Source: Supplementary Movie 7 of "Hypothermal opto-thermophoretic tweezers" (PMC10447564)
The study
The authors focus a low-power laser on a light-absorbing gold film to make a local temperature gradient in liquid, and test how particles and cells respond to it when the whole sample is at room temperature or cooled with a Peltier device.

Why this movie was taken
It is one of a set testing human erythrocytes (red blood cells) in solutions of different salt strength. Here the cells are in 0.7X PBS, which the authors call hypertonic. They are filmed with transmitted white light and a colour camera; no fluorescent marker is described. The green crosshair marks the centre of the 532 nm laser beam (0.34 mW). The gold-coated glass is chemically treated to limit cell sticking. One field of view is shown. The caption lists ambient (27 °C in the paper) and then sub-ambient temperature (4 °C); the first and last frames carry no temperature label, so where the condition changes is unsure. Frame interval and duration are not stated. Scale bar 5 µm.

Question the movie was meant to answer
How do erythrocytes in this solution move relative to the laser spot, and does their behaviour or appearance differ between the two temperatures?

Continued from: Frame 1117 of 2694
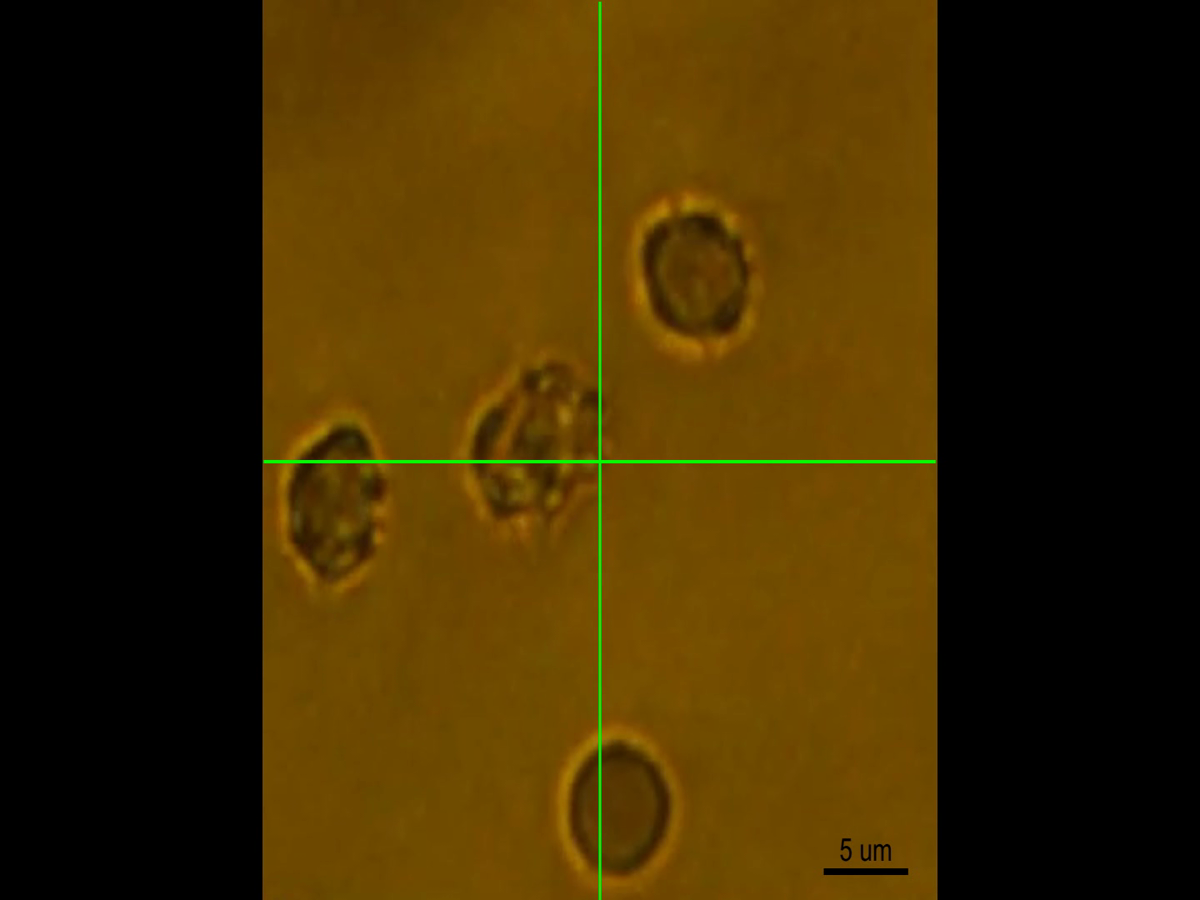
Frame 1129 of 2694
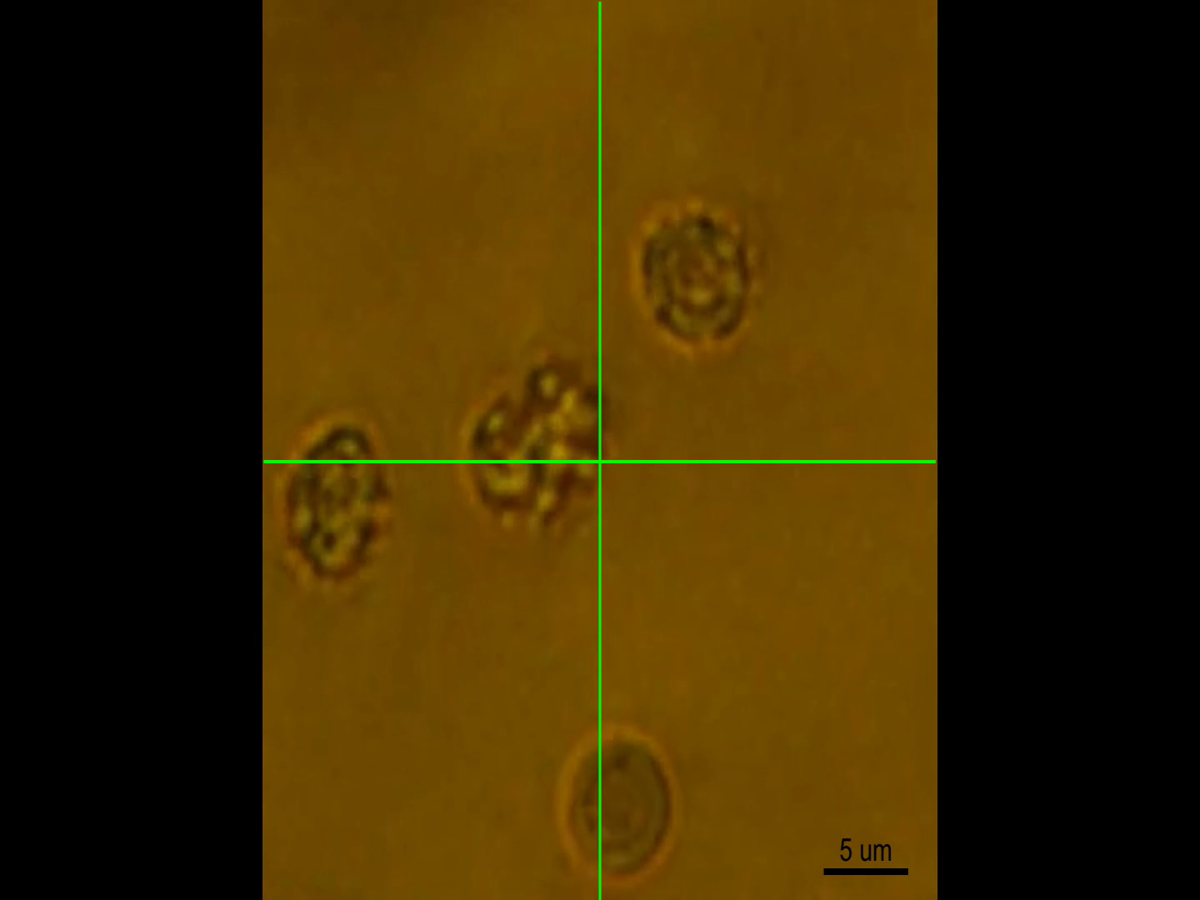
The erythrocytes hold their positions and outlines while their interiors change together, quickly at first and then hardly at all, so this is another focal shift rather than a response to heat or osmolarity. The new plane reveals membrane relief again: the cell on the far side of the beam shows bumps across its face and short projections around much of its rim. Its smoother look in the previous plane came from focus; it is an echinocyte, and the far-left cell is also bumpy all over.

The cell beside the beam stays put, its rounded lobes separated by a deep groove where the lengthwise ridge lay. Membrane folded over a stiff spectrin skeleton would look like this, though a slight roll cannot be excluded.

The lowest cell turns pale, with faint rings inside a smooth rim. Because it paled with the refocus and kept its size, haemoglobin loss is unlikely. The beam is still dark, so the cells remain unheated.

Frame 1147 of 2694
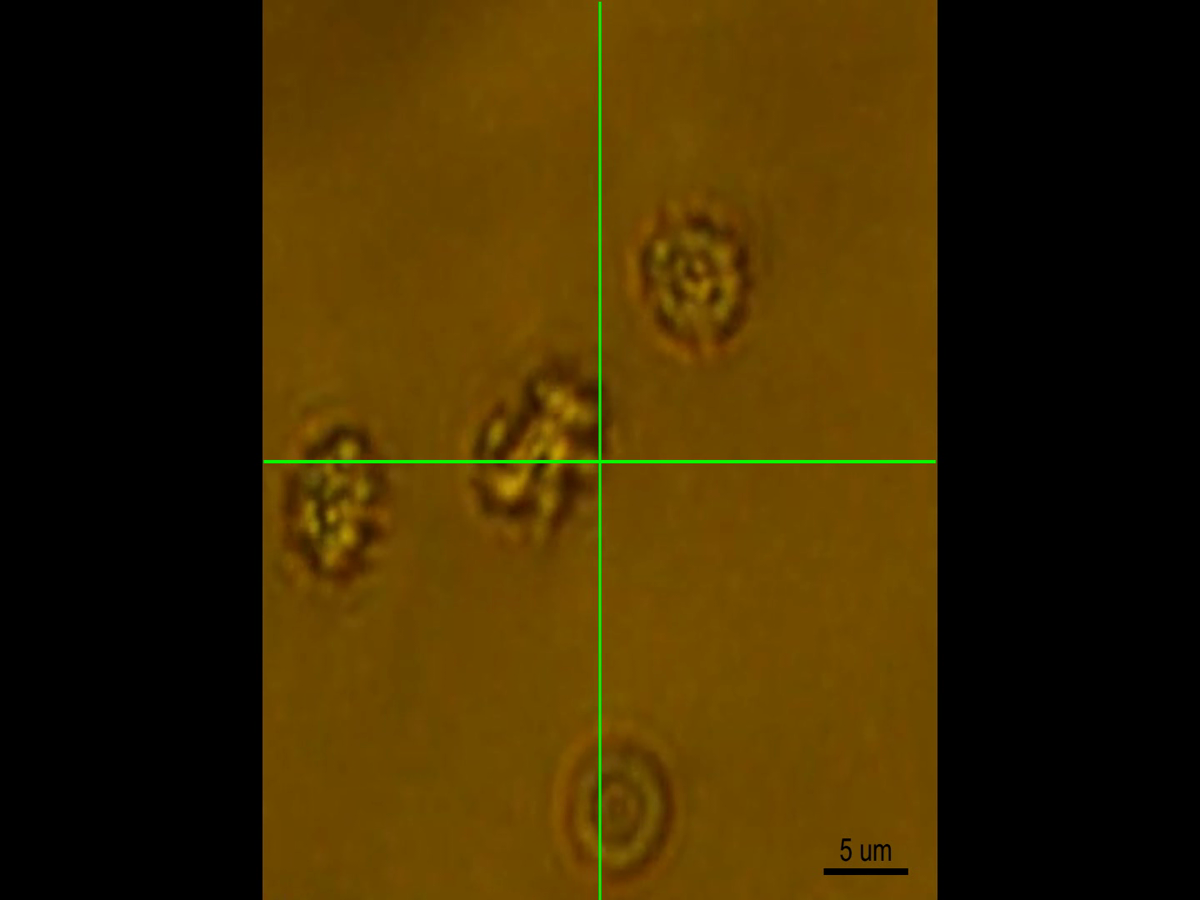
The erythrocytes keep their positions and sizes while bright points sharpen across the three crenated cells and rings return in the smooth lowest cell. These changes build gradually and together, so focus is still moving and no osmotic or thermal response is evident. Haemoglobin-filled bumps probably act as tiny lenses, which would explain why the far-left cell and the one across the beam now look more spotted without having grown new spicules. The lowest cell's rings come and go with focus, so they reveal little about whether it is a disc or more rounded.

The cell beside the beam stays put in nearly the same pose. Its lobes blend into a bright diagonal band, but the notch on the side away from the laser survives the refocus, supporting a real indentation in the spectrin-backed membrane. The neighbours are now close to the focus they had when the laser went off, and against them this cell sits about 1 µm farther from the beam than it did then. The warm spot's absence has let it wander, but this single retreat could be chance.

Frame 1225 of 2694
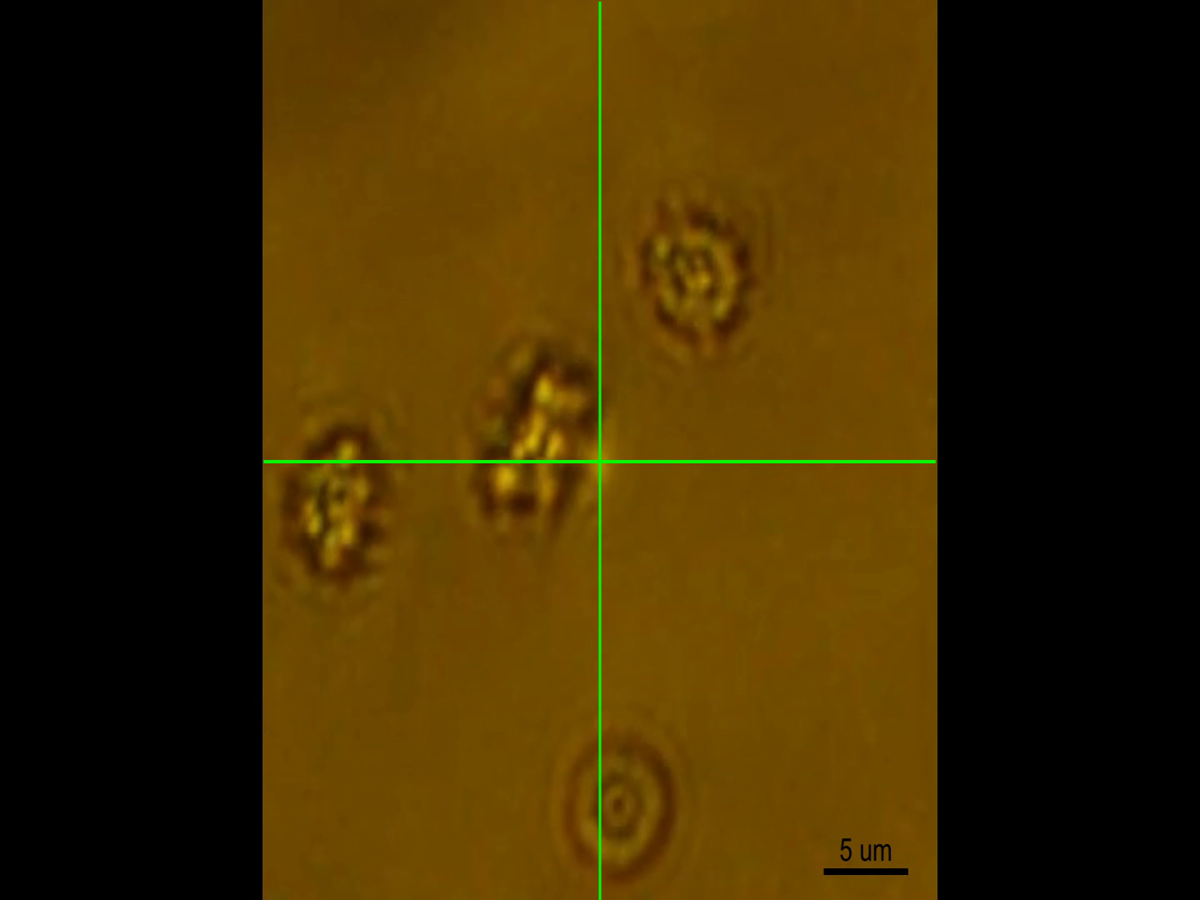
The crenated erythrocyte beside the beam keeps rolling before the heating resumes, so its turning does not need a thermal gradient. While the beam centre is still dark, its left-hand lobe shrinks and the groove beside it closes, leaving a narrower body with one bright ridge. Its pattern changes about as fast in the dark as it did under the laser. Brownian rotation or weak flow acting on a loosely held, stiff echinocyte could do this, which weakens my earlier case for heat-driven torque.

The glow then reappears abruptly while the outer cells' focus barely changes, so the laser is on again. As it returns, the cell shifts about 0.5 µm, mostly along the spot and slightly away, then nearly stops, with its rim just clear of the beam. New thermo-osmotic flow might give such a nudge, but one small step could also be chance. Neither attraction nor repulsion is clear yet.

The outer cells stay put, the crenated ones keep their spicules, and none lyses.

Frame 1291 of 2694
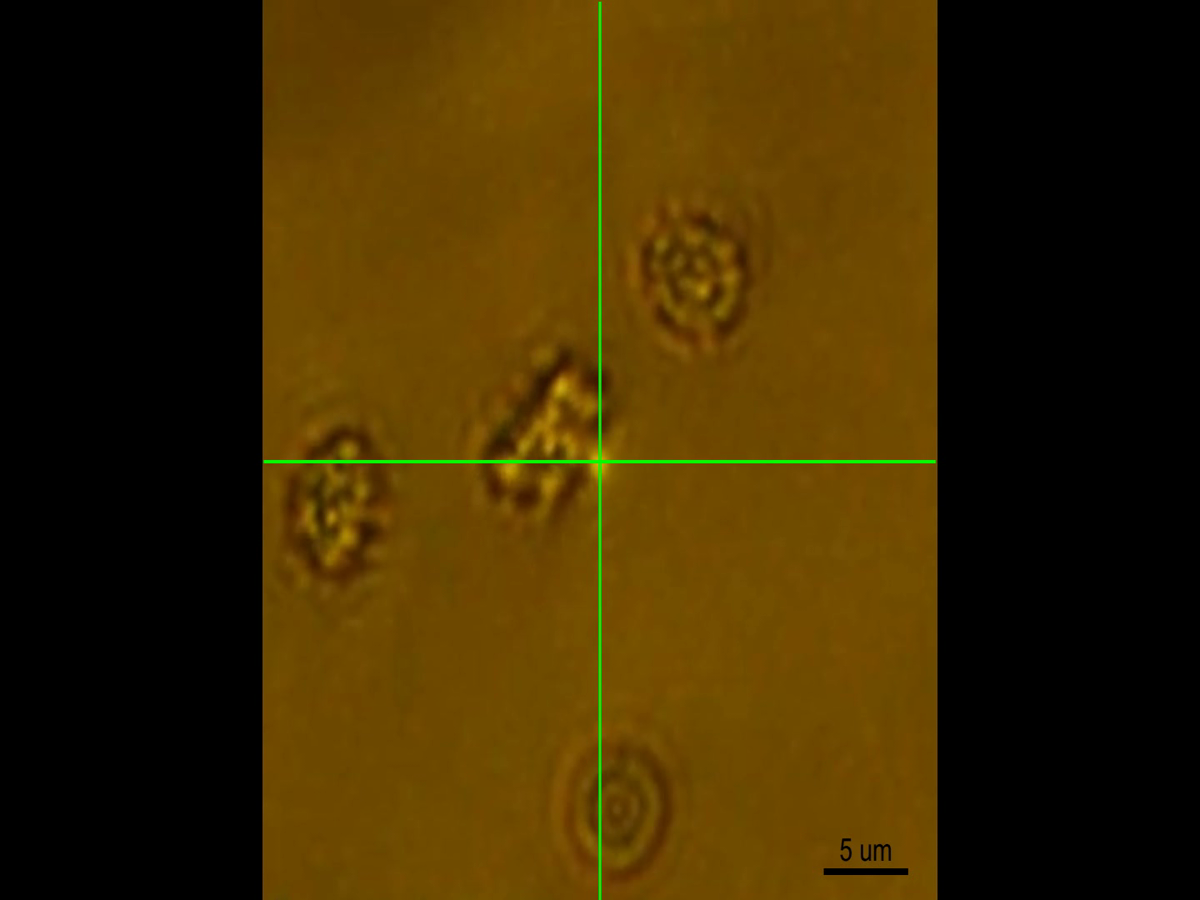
The crenated erythrocyte beside the beam makes a small turn while staying at the edge of the warm spot. It holds its pose at first, then leans gradually into a more diagonal posture. Its far end swings about 0.5–1 µm toward the laser side, while its lower end draws up slightly. The margin nearest the spot barely advances, so the cell pivots rather than being pulled to the centre. Thermo-osmotic slip acting unevenly on the near side, or a loose contact with the glass serving as a hinge, could produce this. Having seen it roll with the beam dark, I cannot exclude Brownian rotation.

Its bumps become finer and its outline clearer, but the outer cells' internal patterns also shift, so focus probably contributes. The beam glow sharpens over the same period, so its brightness is not a reliable measure of heating.

The three neighbours keep their places and sizes, showing no osmotic response or lysis at 27 °C. The cell has been neither drawn in nor driven sideways since the laser came back.

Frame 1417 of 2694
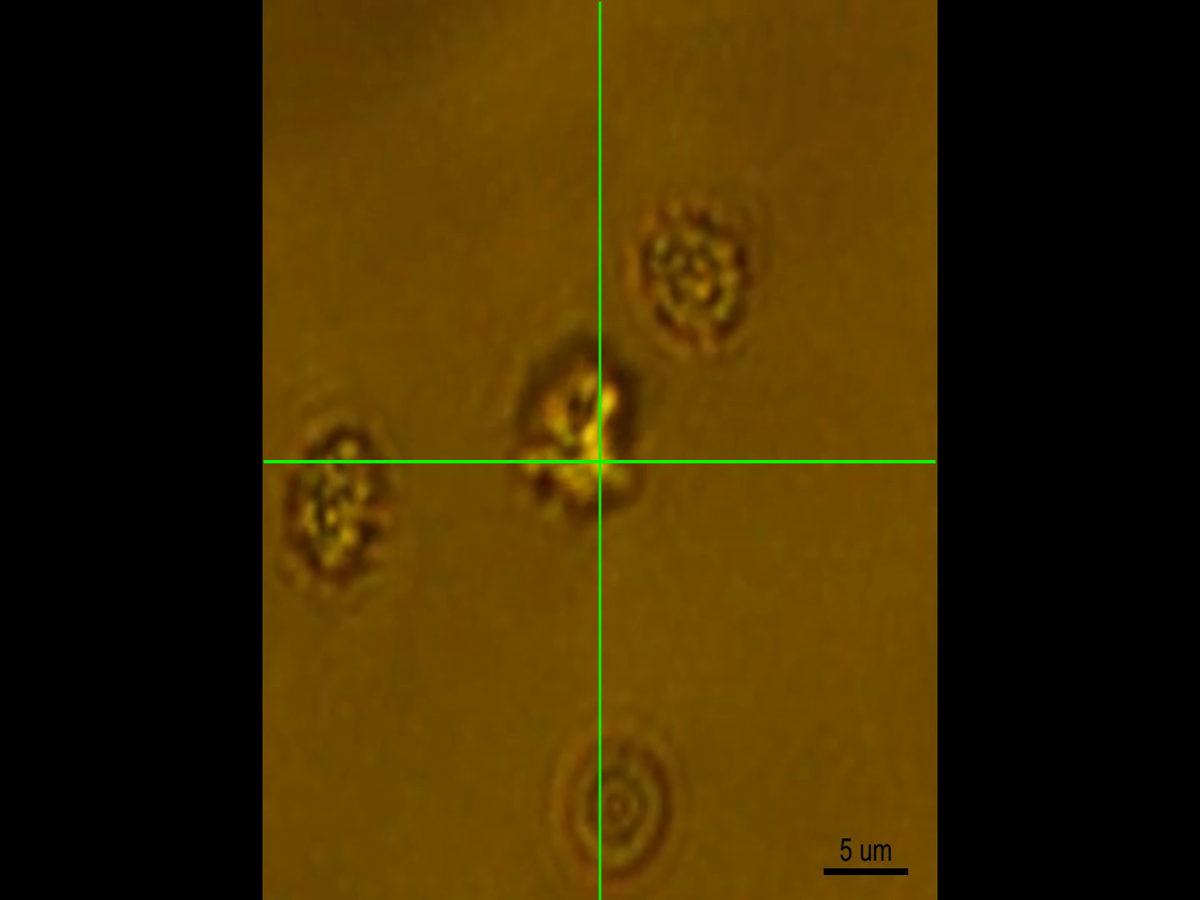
The crenated erythrocyte beside the laser now moves onto the warm spot, rolling as it goes. It holds still at first, then its diagonal ridge breaks into shifting lobes as the cell turns upright. Its body next slides about 1.5–2 µm sideways, until its lower part covers the beam centre. The neighbours keep their places and focus, so this is real movement of one cell rather than sample drift or refocusing.

This second sideways approach with the laser on, after a retreat in the dark, suggests that heating or light brings the cell in at 27 °C, although two approaches by one cell leave room for chance. Inward flow along the heated gold would do it, and optical force could add to it once the cell overlaps the beam. Thermo-osmotic attraction is possible but sits badly with the authors' "Repulsion" title.

Late in the move the cell's rim becomes broader and softer while its neighbours stay sharp. It has probably tilted or started to rise, and being pushed away from the hot film would carry it that way. Its bumps persist without lysis.

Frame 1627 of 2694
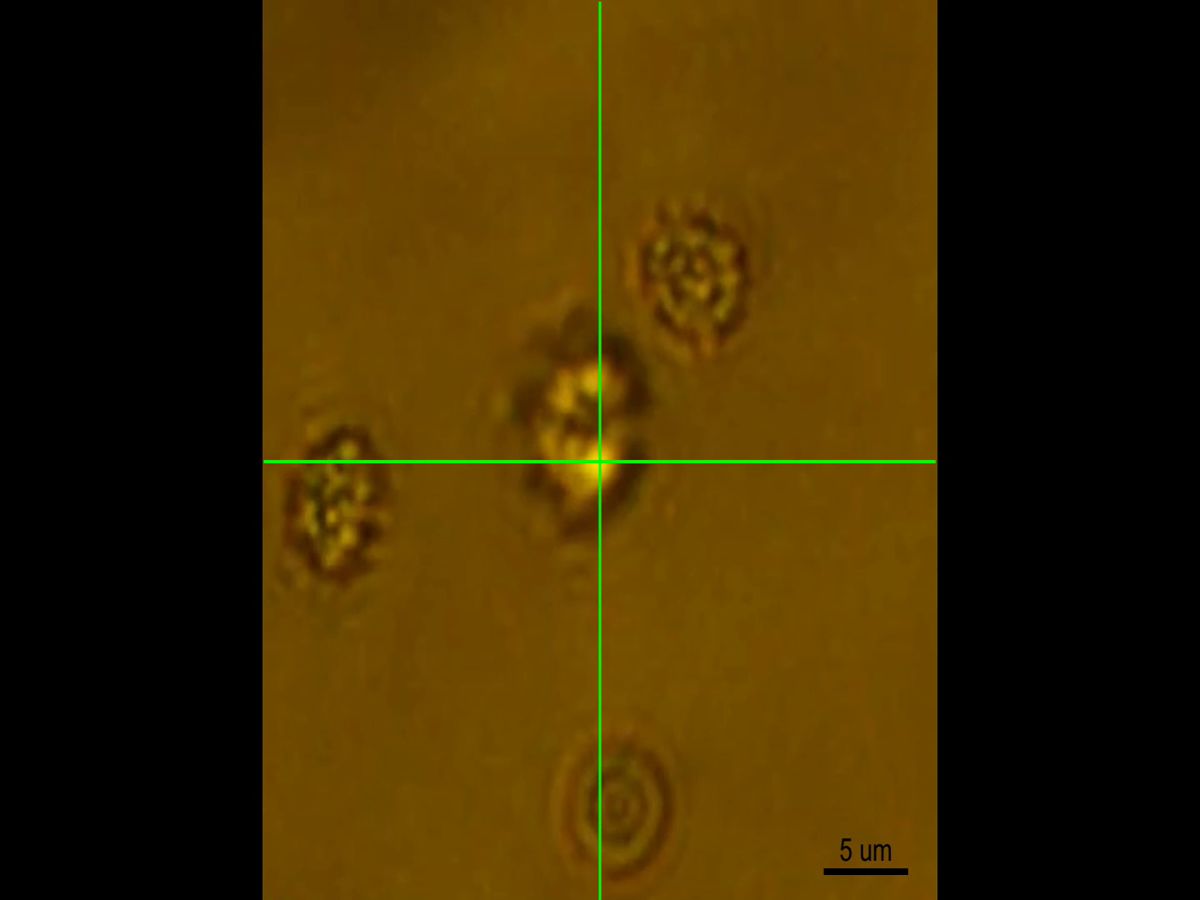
The crenated erythrocyte is probably being lifted away from the heated film while it stays close to the beam sideways. Its lobes merge and its dark scalloped rim broadens and softens steadily, enlarging its apparent area by roughly a quarter, while its neighbours stay equally sharp throughout. Refocusing cannot explain a change confined to one cell, and the persisting lobes argue against osmotic swelling, so it has most likely changed height.

This may be what the authors mean by "Repulsion": in their 27 °C movie of 2.66 µm beads, the bead likewise goes steadily out of focus while staying within a micrometre or two of the beam. Thermophoresis away from the hot surface, upward flow from the gold or light pressure could each lift the cell.

Early on it rolls quickly, exposing a rosette of rounded lobes, then settles back with its lower part over the beam. Its body makes almost no net sideways progress, remaining about 2 µm off-centre, perhaps held by inward flow or optical force. The glow strengthening at the beam probably reflects the cell scattering or focusing light, not necessarily greater heating. The three neighbours hold their places and shapes, and none lyses.

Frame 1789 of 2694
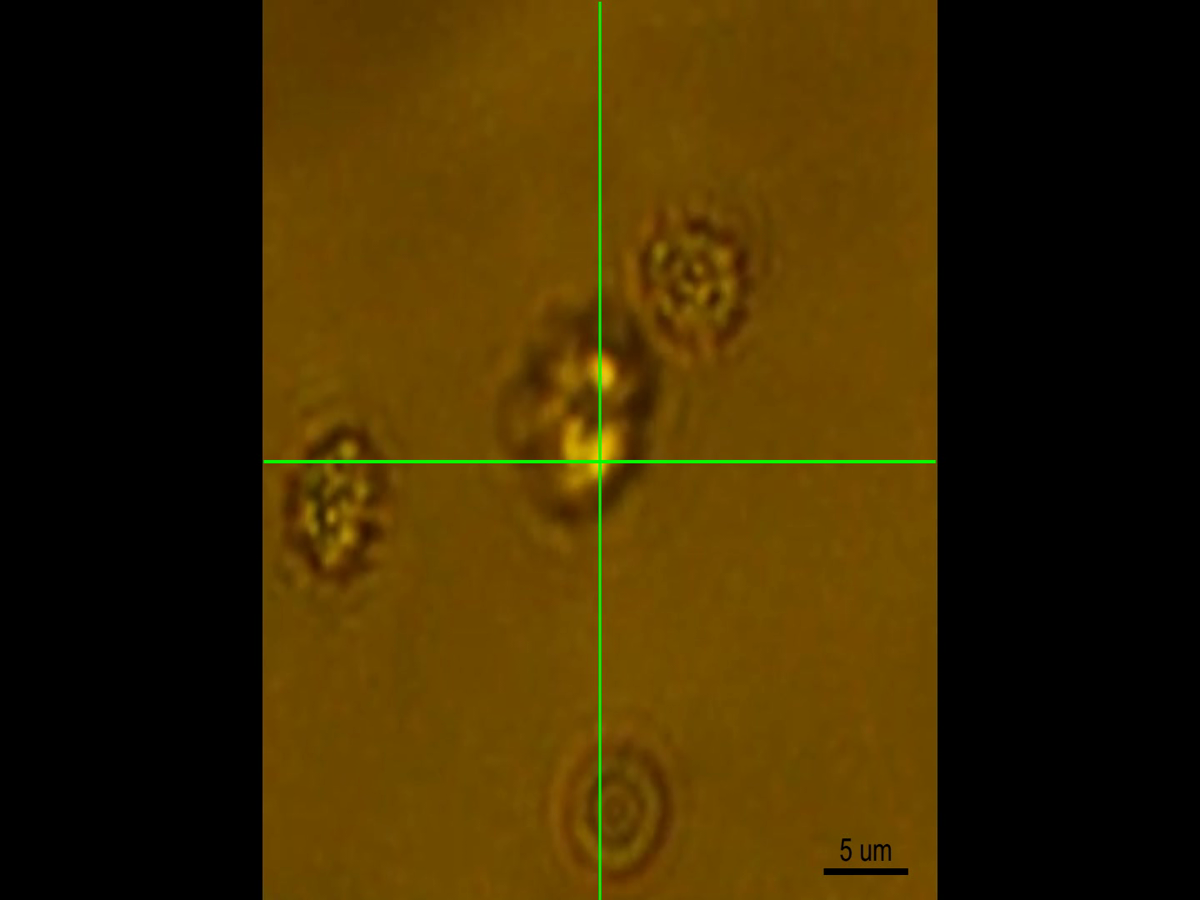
The crenated erythrocyte stays blurred and close to the beam, so it probably remains raised above its neighbours, which are still sharp. It jostles there rather than settling onto the centre. It rolls early: the notch in its right rim closes, its left flank broadens by about 1 µm and its lobes regroup into an upper and a lower cluster. After that it largely keeps its pose. Meanwhile it edges slightly farther over the beam, then backs off by about 0.5 µm, still overlapping it. Small reversible steps like these fit Brownian motion under a weak sideways confinement, from inward flow or optical force, while the film pushes the cell upward.

The bright patches move with the cell's lobes, and one lies well away from the beam. This supports haemoglobin-filled bumps focusing light and means their brightness cannot report heating. The smoother, broader rim probably reflects tilt or height, not swelling.

The other three cells keep their places and shapes, and none lyses at 27 °C.

